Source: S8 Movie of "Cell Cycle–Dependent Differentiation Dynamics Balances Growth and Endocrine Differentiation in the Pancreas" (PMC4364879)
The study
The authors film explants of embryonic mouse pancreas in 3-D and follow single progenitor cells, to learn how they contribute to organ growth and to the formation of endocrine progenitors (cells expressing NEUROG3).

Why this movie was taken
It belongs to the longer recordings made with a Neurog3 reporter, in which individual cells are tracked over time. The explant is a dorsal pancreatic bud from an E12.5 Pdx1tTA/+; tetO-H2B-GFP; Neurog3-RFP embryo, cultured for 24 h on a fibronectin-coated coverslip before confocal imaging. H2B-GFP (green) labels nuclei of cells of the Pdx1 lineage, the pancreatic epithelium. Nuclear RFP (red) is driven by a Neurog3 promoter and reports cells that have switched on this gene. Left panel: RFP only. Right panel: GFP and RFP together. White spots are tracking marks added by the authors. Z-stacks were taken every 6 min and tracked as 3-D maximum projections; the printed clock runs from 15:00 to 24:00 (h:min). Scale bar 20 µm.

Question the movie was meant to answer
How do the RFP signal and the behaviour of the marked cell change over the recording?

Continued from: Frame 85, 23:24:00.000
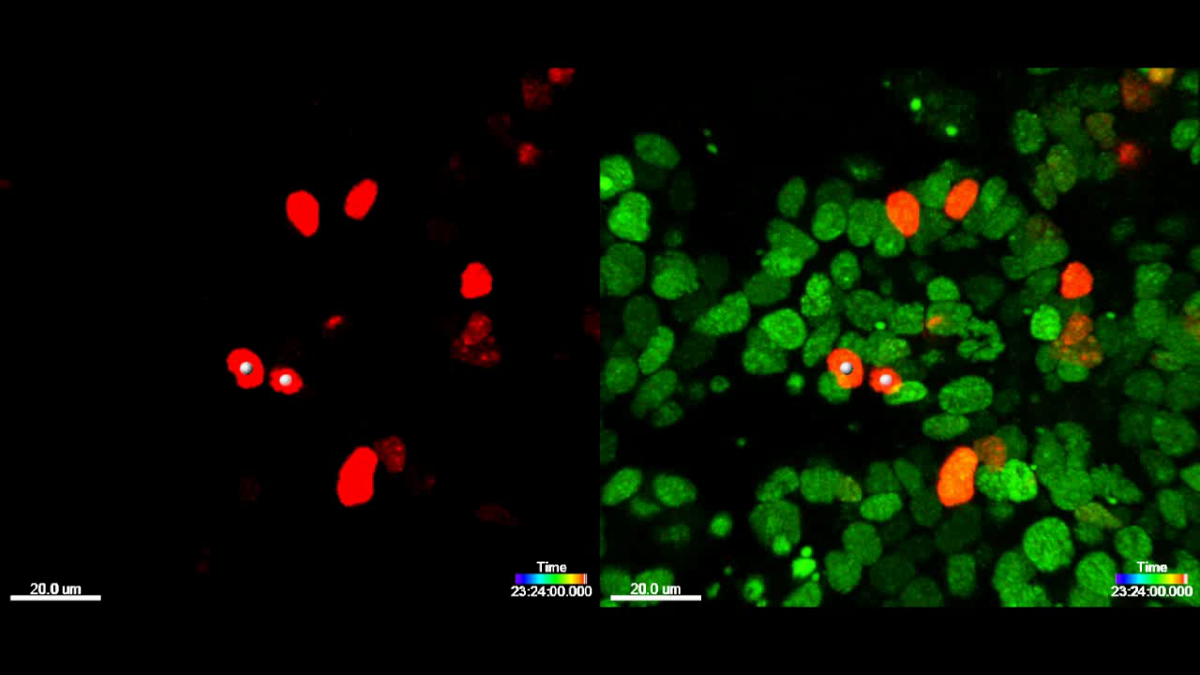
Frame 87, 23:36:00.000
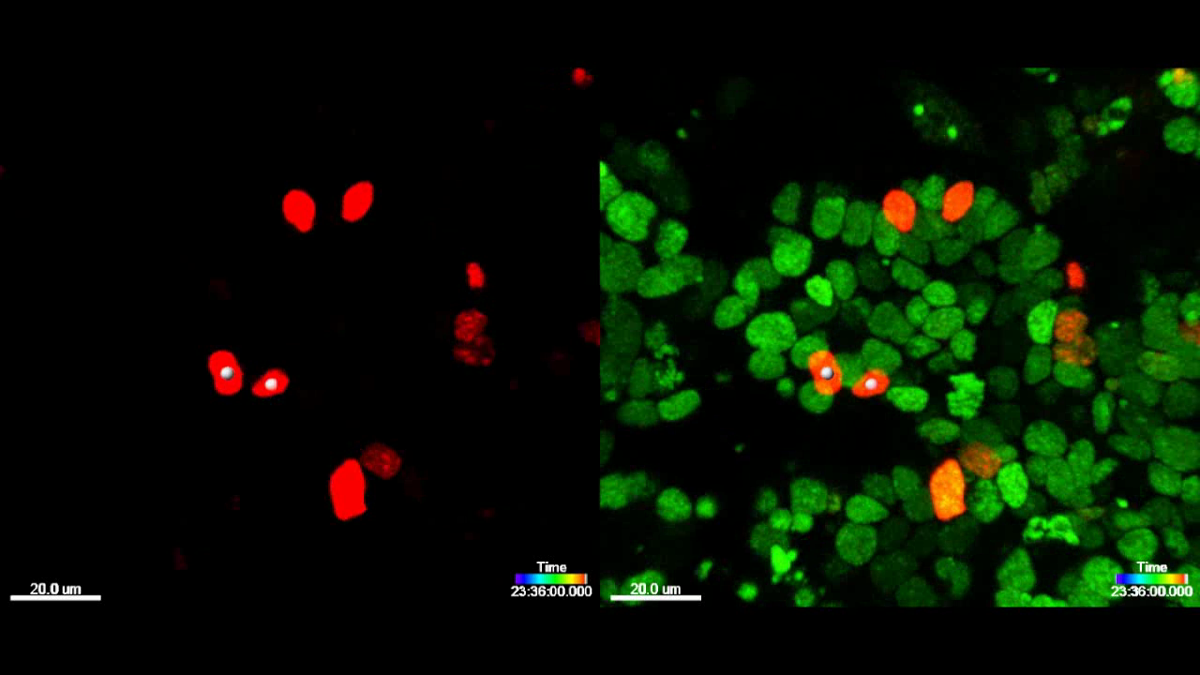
The Neurog3-positive sisters remain loosely apart while progenitors around them enter mitosis. Their spacing grows from 9 to about 10.5 µm by 23:30, then holds. Both move away from the strongest reporter cells, the farther by about 4.5 µm and the other by about 3 µm. An RFP-negative nucleus abutting the farther sister moves just as far, so local tissue movement probably carries much of this. The nearer sister's outline fills out and elongates, supporting depth as the cause of its small size at 23:24. Both stay in interphase with strong RFP.

Two more RFP-negative progenitors condense within 6 minutes. One oval nucleus between the sisters and the strongest cell becomes clumped chromosomes; a large round one beyond that cell becomes thread-like, then an irregular, gapped band, both consistent with prometaphase. The mitotic cell noted at 23:24 thins to a crescent and disappears without visible daughters, as the kidney-shaped nucleus's remnant and other reporter nuclei also fade, so the imaged depth probably shifted.

The strongest reporter outline straightens, with the dimmer cell still touching.

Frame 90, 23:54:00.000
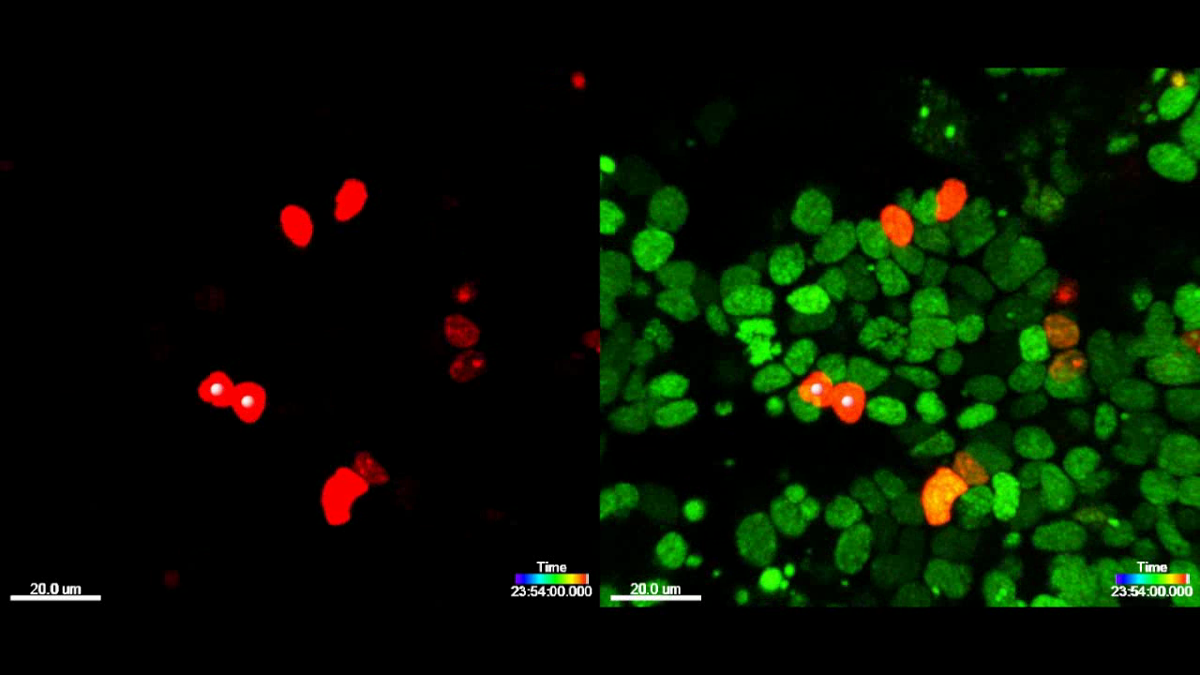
The Neurog3-positive sisters meet again while an RFP-negative progenitor beside them completes chromosome separation. Their spacing falls from 10.5 to about 6.5 µm by 23:48, then opens slightly to 7.5 µm with the nuclei still abutting. The sister nearer the strongest reporter cells covers about 6.5 µm, but its RFP-negative neighbour moves nearly as far the same way, so local tissue movement probably drives much of this reunion. Both sisters stay in interphase with strong RFP, and neither divides again.

The clumped oval progenitor compacts by 23:42 and has two chromatin plates about 12 µm apart at 23:48, confirming mitosis; they become compact daughter masses by 23:54. Two other RFP-negative nuclei condense, one into bright lobed clumps by 23:48, the other into thread-like chromosomes by 23:54, so progenitor expansion continues alongside endocrine commitment. The gapped band beyond the strongest cell disappears without visible daughters, leaving its outcome unknown.

The strongest reporter outline bends again, with the dimmer cell still touching.

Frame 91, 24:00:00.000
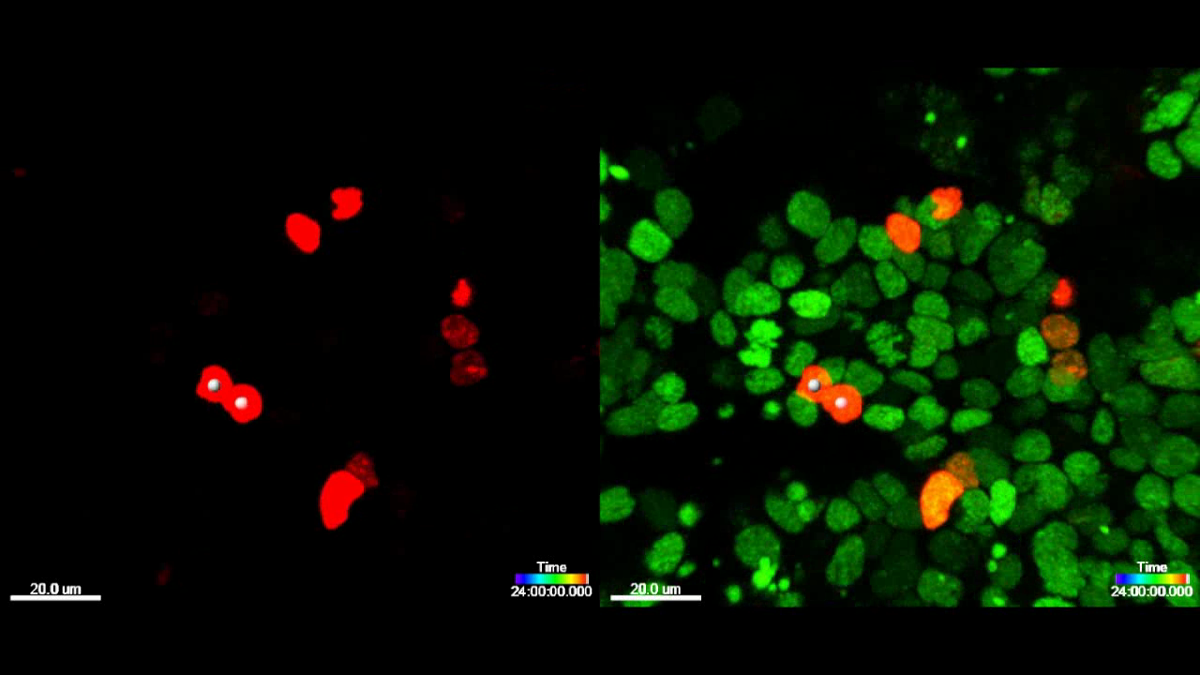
The Neurog3-positive sisters end the recording still abutting, about 7 µm apart, both in interphase with strong nuclear RFP and no second division some 4.5 h after anaphase. Over the whole movie, the marked cell gained the reporter, then divided once, and both daughters kept it. Their RFP is now far above the mother's level, which makes continued reporter synthesis likely after division as well as inheritance. NEUROG3 protein itself is not seen, and near-saturated RFP could hide a difference between the sisters. Whether their repeated meetings reflect adhesion or confinement also stays open.

RFP-negative progenitors nearby are still dividing. The lobed chromatin resolves into two masses about 5 µm apart but still bridged, probably early anaphase, while the thread-like nucleus becomes more ragged as its chromosomes condense, consistent with prometaphase.

A reporter-positive nucleus at the upper edge of the mass becomes notched without dispersing its RFP, favouring deformation over mitosis. The dimmer cell still touches the strongest reporter cell.

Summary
The embryonic pancreatic epithelium grows through division of Pdx1-lineage progenitors, while scattered cells activate Neurog3 and enter the endocrine programme. Here, RFP-negative progenitors divided throughout, for example at 16:42-16:54, 18:36-18:42, 19:18-19:36, 21:12-21:24 and 23:48-23:54, often close to reporter-positive cells.

The marked cell lacked detectable RFP at 15:00. A faint signal emerged between about 16:45 and 17:06 and was unmistakable by 18:30; given reporter lag, the promoter probably became active earlier. The large interphase nucleus grew brighter to 18:54, then entered mitosis. By 19:18 chromosomes were condensed and RFP dispersed as the nuclear envelope broke down, and anaphase was visible at 19:30. Both daughter nuclei recovered RFP by re-import. RFP then roughly doubled again between 20:00 and 21:36 at nearly constant H2B-GFP and ended far above the mother's level, which suggests continued synthesis.

Neither daughter divided again by 24:00. They separated to about 20 µm, returned by 21:18, then repeatedly parted and met, partly carried by tissue movement. The two strongest reporter cells stayed in contact and deformed around each other for about five hours, until one was lost from view at 21:48-21:54.

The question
The marked cell went from no detectable RFP (15:00) to low but clear RFP (18:30-18:54), divided once (19:18-19:36), and produced two daughters with similarly strong RFP that stayed in interphase (21:06, 22:48, 24:00). The movie clearly shows that reporter expression became visible before division and persisted in both daughters, so low-level activation did not prevent mitosis. In the study's S7 movie the order is reversed: two daughters stay RFP-negative for about 9-12 h after division before switching on, so activation can fall on either side of a division.

It answers the rest only partly. Reporter lag hides the true onset, depth changes blur the rate of rise, and RFP saturates the display in both sisters from about 21:54, which could mask differences between them. Final endocrine fate, permanent cell-cycle exit and NEUROG3 protein are not shown. One lineage cannot tell us how common this sequence is.

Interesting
1. The sisters repeatedly part and meet (near 20 µm at 20:48, 6 µm at 21:30, 12 µm at 21:42, abutting at 24:00). Intermittent adhesion or confinement could explain this. The movement is certain, its cause is not. Test: membrane and E-cadherin reporters, adhesion blocking, and comparison with unrelated neighbours in 3-D.

2. A dim reporter cell beside the strongest cells keeps a nearly flat RFP level from 20:18 to 24:00, while the sisters climb from a similar level to saturation. It may hold a low Neurog3 state, perhaps through Notch signalling from its neighbour. The flat signal is fairly secure, since its H2B-GFP does not fall; the cause is a guess, and its identity before 20:18 is uncertain. Test: quantify RFP through the full stack alongside a Notch reporter, and inhibit Notch.

3. The two strongest cells pair by 16:36 and mould around each other until 21:48, which may be early clustering or a sister pair. Contact is likely, clustering is tentative, and the fate of the lost partner is unknown. Test: track them backwards and through the full stack, use clonal labels, and stain afterwards for NEUROG3, hormones and E-cadherin.

